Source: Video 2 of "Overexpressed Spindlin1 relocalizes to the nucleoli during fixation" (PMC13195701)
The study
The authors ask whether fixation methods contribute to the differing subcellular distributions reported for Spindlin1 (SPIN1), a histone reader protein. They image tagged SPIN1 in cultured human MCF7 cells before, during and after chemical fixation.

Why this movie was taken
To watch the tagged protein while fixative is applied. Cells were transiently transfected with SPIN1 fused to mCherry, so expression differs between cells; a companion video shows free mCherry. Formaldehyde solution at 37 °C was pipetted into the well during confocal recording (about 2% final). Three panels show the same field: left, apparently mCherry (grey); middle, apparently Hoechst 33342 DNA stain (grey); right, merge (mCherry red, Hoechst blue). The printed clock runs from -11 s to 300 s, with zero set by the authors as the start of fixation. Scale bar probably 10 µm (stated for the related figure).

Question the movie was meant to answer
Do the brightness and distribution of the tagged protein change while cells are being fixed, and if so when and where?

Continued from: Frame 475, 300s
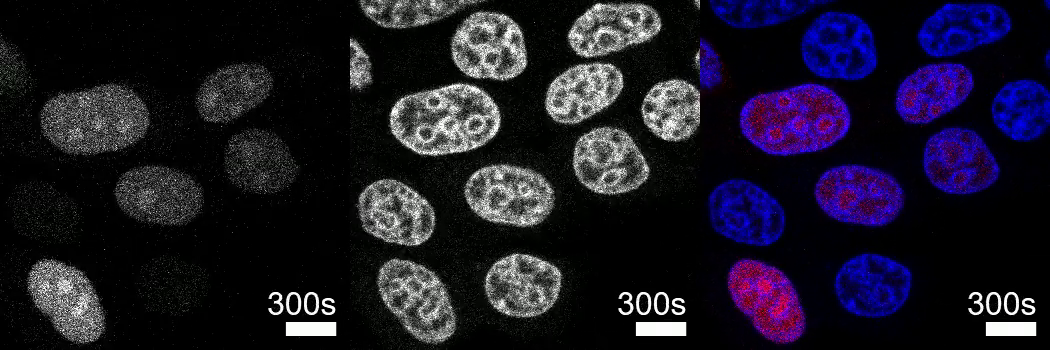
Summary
SPIN1, a reader of methylated histone H3, probably exchanges between chromatin, nucleoli and nucleoplasm in living cells. At -11 s SPIN1-mCherry fills MCF7 nuclei almost evenly, at very different expression levels, and is nearly absent from the cytoplasm. From -3 s Hoechst brightens in all nuclei, expressing or not, so liquid and probably formaldehyde had arrived. SPIN1-mCherry dims at once in two nuclei, partly through a focus shift that reverses by 4 s. In the large, central and brightest nuclei most of the loss comes later, between 4 s and about 90 s, with half of it by about 20–25 s.

Nucleolar contrast grows during the same decay. SPIN1 in Hoechst-rimmed voids, probably nucleoli, goes from about equal to the nucleoplasm to about 1.2–1.4 times it at 12 s and 1.4–1.5 times at 43 s, in every clearly expressing nucleus. From about 100 s to 300 s brightness and pattern are nearly steady, apart from small changes that follow focus. This fits progressive crosslinking of a mobile pool, though mobility was not measured. SPIN1 never visibly enters the cytoplasm.

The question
Brightness clearly changes: nucleoplasmic SPIN1-mCherry loses about 40–50%, mainly from 4 s to 90 s, then holds (compare -11 s, 24 s and 99 s). Distribution changes too: an even nuclear signal becomes enriched about 1.5-fold in nucleoli, mostly by 43 s, in strong and weak expressers alike.

The free-mCherry companion narrows the cause. Its nuclear signal falls by 50–60% on a similar time course, so the dimming is largely an effect on the tag; because signal holds before fixation and after about 100 s under continued imaging, bleaching is a poor explanation. Free mCherry is excluded from nucleoli and stays below the nucleoplasm there, although its exclusion weakens somewhat. Enrichment therefore depends on SPIN1. The movie does not prove movement: nucleolar brightness shows no consistent gain above its live level, so capture is inferred from nucleoli keeping 80–86% while the tag dims elsewhere. An unfixed, liquid-addition control is still needed.

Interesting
1. Hoechst brightens about four- to fivefold within about 15 s, whether or not cells express SPIN1, and similarly in the companion. Its start is graded down the field and within nuclei at -3 s, probably because dye entry began during that scan. Fixative may open membranes or stop dye efflux. The rise is certain, the cause is not. Adding buffer alone or blocking efflux pumps would separate these causes.

2. Dimming and nucleolar contrast develop together from about 4 s, but contrast nearly stops growing at about 40 s while dimming continues to about 90 s. SPIN1 redistribution may therefore end, as crosslinking takes hold, before the tag finishes reacting. I am moderately sure, since focus and noise affect the ratios. Another tag, histone-binding mutants and FRAP during fixation would test it. In other work, Sox2 leaves mitotic chromosomes while formaldehyde is added, and stably bound factors were predicted to resist this (PMC5156526).

3. SPIN1 stays nuclear and nuclei keep nearly the same outline throughout, even as Hoechst changes. Nuclear retention may outlast any early membrane damage because SPIN1 is bound or quickly crosslinked. Confidence is low, because faint leakage could escape detection. Co-imaging inert nuclear proteins of different sizes, with a nuclear-envelope marker, would test it.

